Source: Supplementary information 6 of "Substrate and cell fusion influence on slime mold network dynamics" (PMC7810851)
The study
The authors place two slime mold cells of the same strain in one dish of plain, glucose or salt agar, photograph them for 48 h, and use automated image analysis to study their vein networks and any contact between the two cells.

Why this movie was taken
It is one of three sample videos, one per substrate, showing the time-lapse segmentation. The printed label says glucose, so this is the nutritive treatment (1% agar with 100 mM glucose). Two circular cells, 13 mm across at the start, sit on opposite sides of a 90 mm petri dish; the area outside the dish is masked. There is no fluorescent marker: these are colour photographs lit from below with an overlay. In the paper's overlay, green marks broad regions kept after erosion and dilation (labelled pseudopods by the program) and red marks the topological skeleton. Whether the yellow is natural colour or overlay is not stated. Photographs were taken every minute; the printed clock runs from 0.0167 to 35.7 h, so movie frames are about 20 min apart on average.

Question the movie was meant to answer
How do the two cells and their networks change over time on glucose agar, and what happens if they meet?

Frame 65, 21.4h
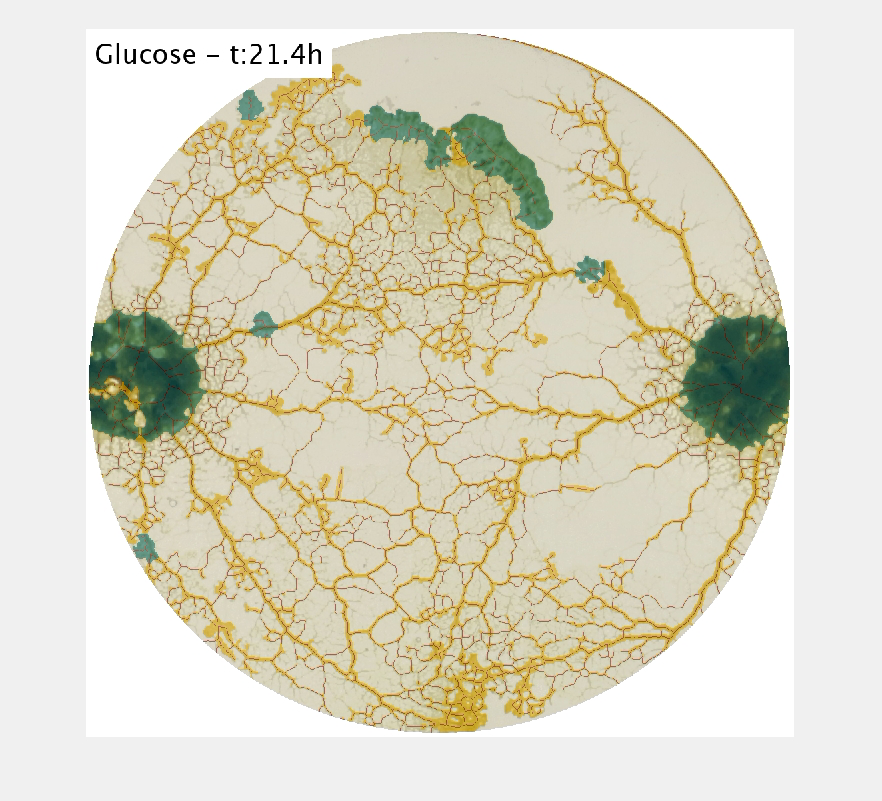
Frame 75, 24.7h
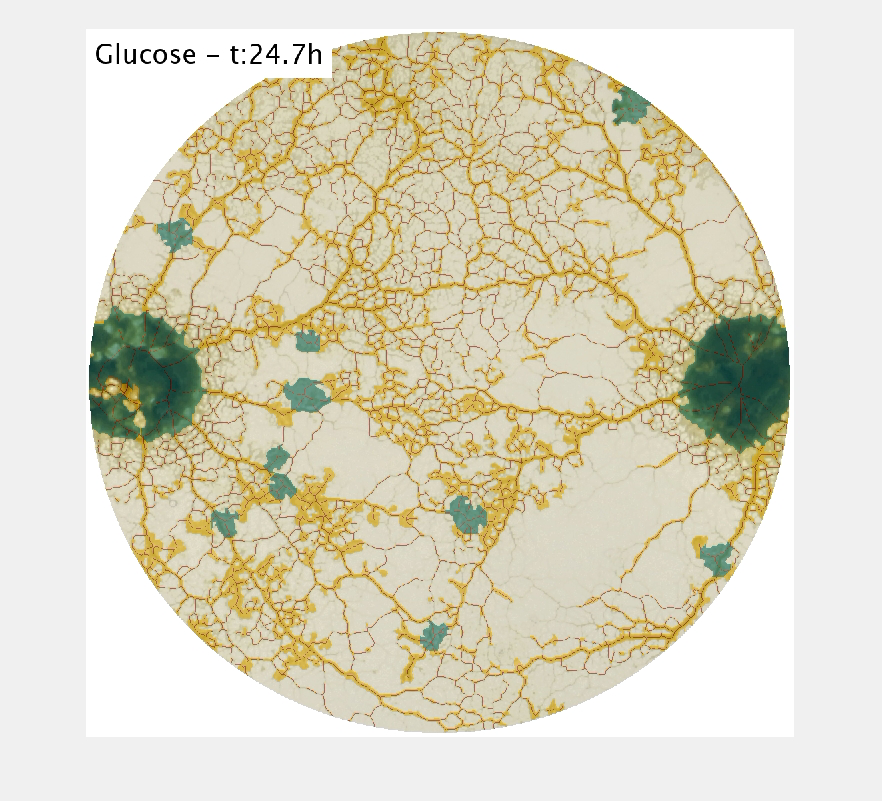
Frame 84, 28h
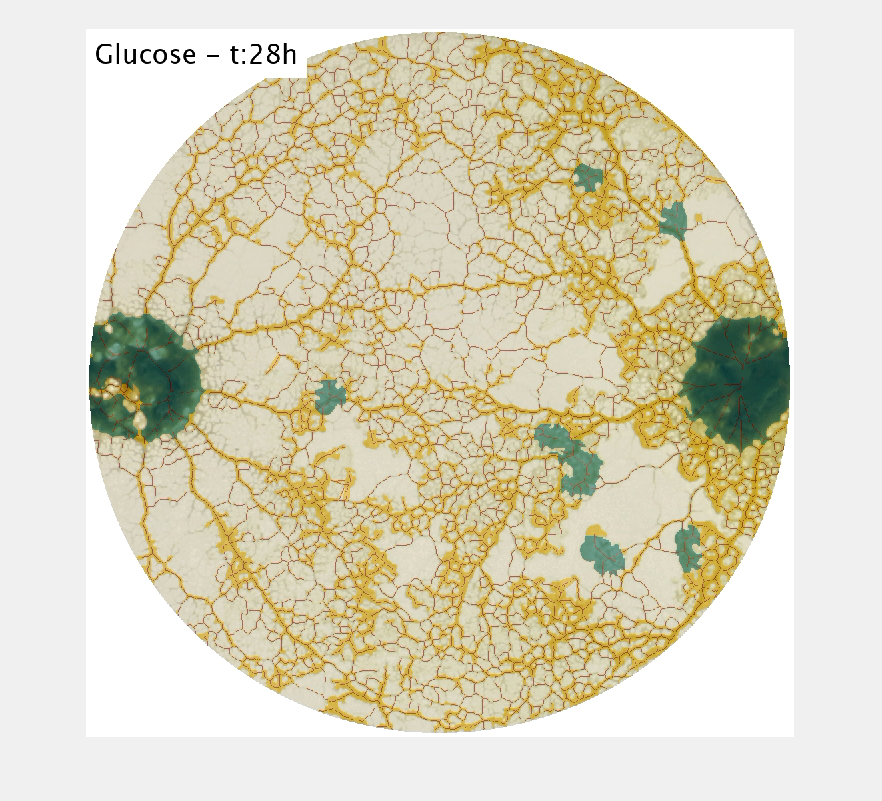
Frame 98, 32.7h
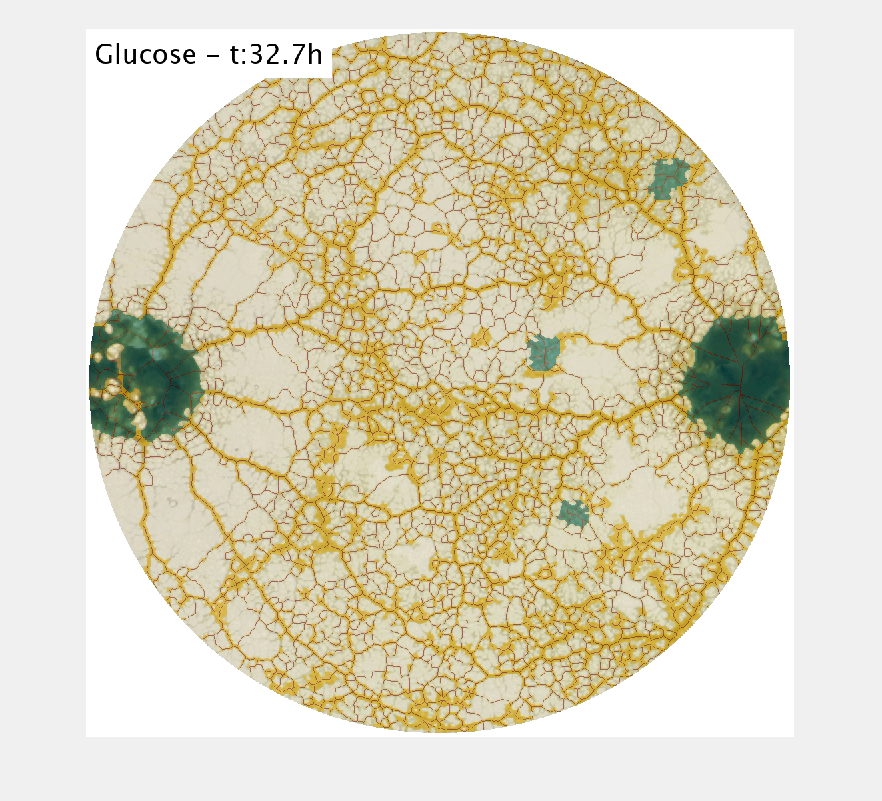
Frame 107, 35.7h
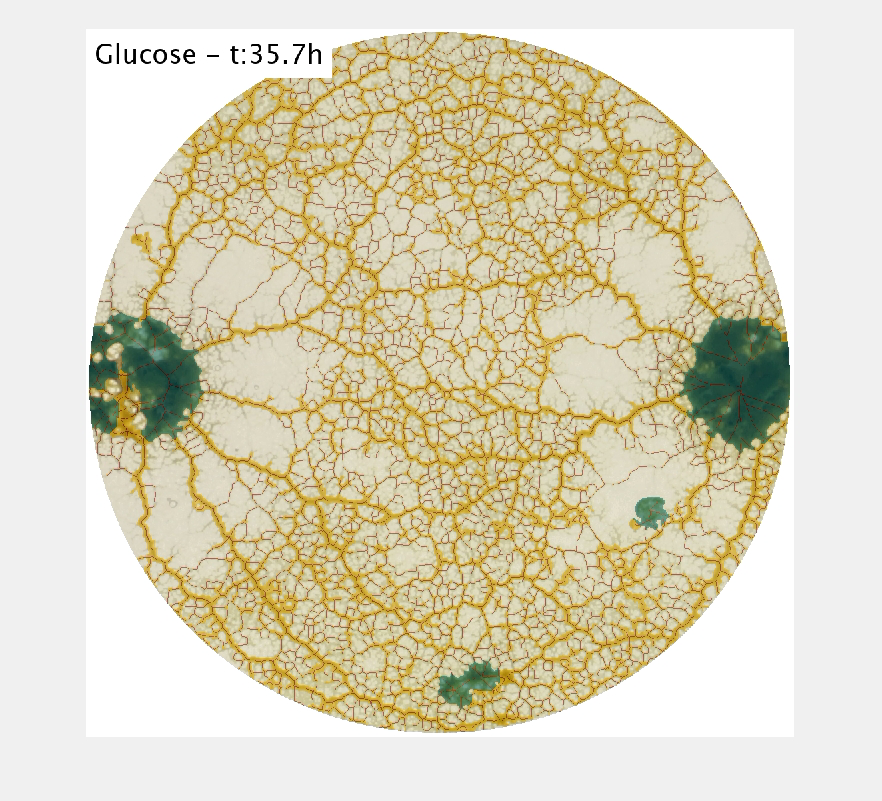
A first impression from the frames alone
Dense tufts appear and vanish across the dish in slow waves lasting hours. In the sampled frames, patches classed as dense cytoplasm number about 5-10 at 22-24.7 h and none are seen at 26.4 h. They return to about 5-7 at 27.4-28.4 h, fall to 1-2 at 29.4-30.4 h, rise to about 5-7 at 32.4-33.4 h, and drop to two at 35.7 h. The patches rise and fall together on both cells' sides and at sites several centimetres apart. The joined plasmodium may therefore switch between a tuft-forming state and an all-mesh state roughly every 3.5-5 h, much slower than the contraction rhythm and the 20-60 min cycle of single fans. Possible causes are global changes in cortical stiffness, total pressure or feeding state. It could also be chance, with few patches and a size threshold that turns a small thinning into a loss of signal. The notes treat these tufts as local events.

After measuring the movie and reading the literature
Slime mold tufts come and go, not together
In the one glucose dish filmed, the number of dense tufts on the joined slime mold rises and falls over hours, but the two sides do not do so at the same time, so a switch of the whole cell between two states is not supported.

The test that would settle this, one-minute photographs of several dishes, could not be run. I have one glucose dish sampled every 20 min, with three rises in 13.7 h.

Two slime mold cells fused and covered the plate; dense tufts then kept appearing on the shared network. The first reader proposed that the whole cell switches between a tuft-forming and an all-mesh state. I counted tufts in all 41 frames from 22 to 35.7 h. The counts do rise near 24.5, 27-29 and 32-34 h and fall near 26, 29.3-32 and 35 h.

The sides do not rise and fall together: left/right correlation is 0.02 for counts and -0.11 for green area. In two of three rises both sides carried similar numbers; in the second, 36 of 42 patch sightings were on the right. Simulations show that a strong shared rhythm would rarely give so low a value (2% of runs at depth 0.9), but a moderate one often would (22% at depth 0.5), so a weak shared rhythm remains possible.

Some results go against simple independent tufts. Counts are overdispersed (p = 0.03) and have a 4.6-h peak (p = 0.01). The right side follows the left by about 3 h (counts r = 0.64, p = 0.02). These were examined after the pattern was seen, over under three cycles. Wide-area measures give no significant period, and the delay is significant at only one of the three cutoffs tried. In control, counts are coupled at the same time (r = 0.41) and again with a delay, but have no count period; salt has no count period either.

The zero at 26.4 h depends on definition. The program keeps only regions surviving a 1 mm-radius erosion. In that frame wide material is near its local maximum, and sub-cutoff tufts sit where green appears one frame later. My own mask overestimates width, so those areas are relative. The 29-32 h trough is a real thinning. Lighting is steady.

Slow pulsatile expansion and refinement, with a longer period on nutrients, is already reported by the same group for single cells (PMC6817824). The source paper's fusion figures 15-19 show no tuft time course and its fusion indices stop at 3 h.

Seen: fluctuating counts without same-time coupling. Inferred: local or regional fan turnover, sharpened by the cutoff. Untested: any cause. The conclusion covers this dish only.

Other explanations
1. Dish-wide synchronous switch every 3.5-5 h. For: 4.6-h count peak; both sides active in 2 of 3 rises; control counts coupled. Against: r = 0.02 at zero lag, right-only second rise, no significant period in wide area, no count cycle in control or salt. A weak shared modulation is not excluded. About 8%.
2. Tuft activity shifting between sides with a delay near 3 h. For: lagged coupling in this dish and partly in control; zero-lag wide area is negative in all three movies (not significant upward; r = -0.05 to -0.68). Against: lag found after the fact, few cycles, does not hold in every measure, and a similar lag in salt mostly before joining argues against flow through the shared network. About 15%.
3. Lighting or camera drift: background changes 1-2 grey levels between frames. Under 3%.
4. Aliasing of the minute-scale contraction rhythm: may add jitter near the cutoff; cannot be tested at 20-min spacing.
5. Refilling of bare gaps: tufts lie 2.05 mm from a gap, random network points 2.00 mm; 74% against 64% within 3 mm, nominal p = 0.007, ignoring clustering. Weak.

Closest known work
PMC6817824 (passages opened): same group, single slime molds on homogeneous agar. Reports expansion/refinement cycles, 'seemingly cyclic fluctuations' of covered area on salt after 18 h, and nutrients 'increasing the period of the pulsatile exploration/refinement movements'. Same: hours-long pulsatile re-exploration. Different: whole-cell area and cluster counts, one cell per dish, no test across regions. Left as new: only the unproven possibility of delayed left/right coupling on a fused, dish-filling network.
PMC7810851 (source, opened): states the alternation as known.
PMC8789834 (passages opened): mesh then refinement as two phases, not repeated switching.
PMC10667701, PMC6478327 (search listing only, not opened).

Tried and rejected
Same-time left/right rhythm: not found; power checked at five depths. Upper/lower halves and quadrants: no clear coupling. Period in wide area at five cutoffs: not significant in glucose. Lighting drift: rejected. Gap adjacency: weak. First count settings missed small patches visible in frames 89 and 91 and were replaced. The site-radius measure is biased, giving non-green sites larger radii than green ones, and is not used.
Changed after the recheck: my earlier text claimed more power than the test has and left out the delayed coupling; both are corrected.

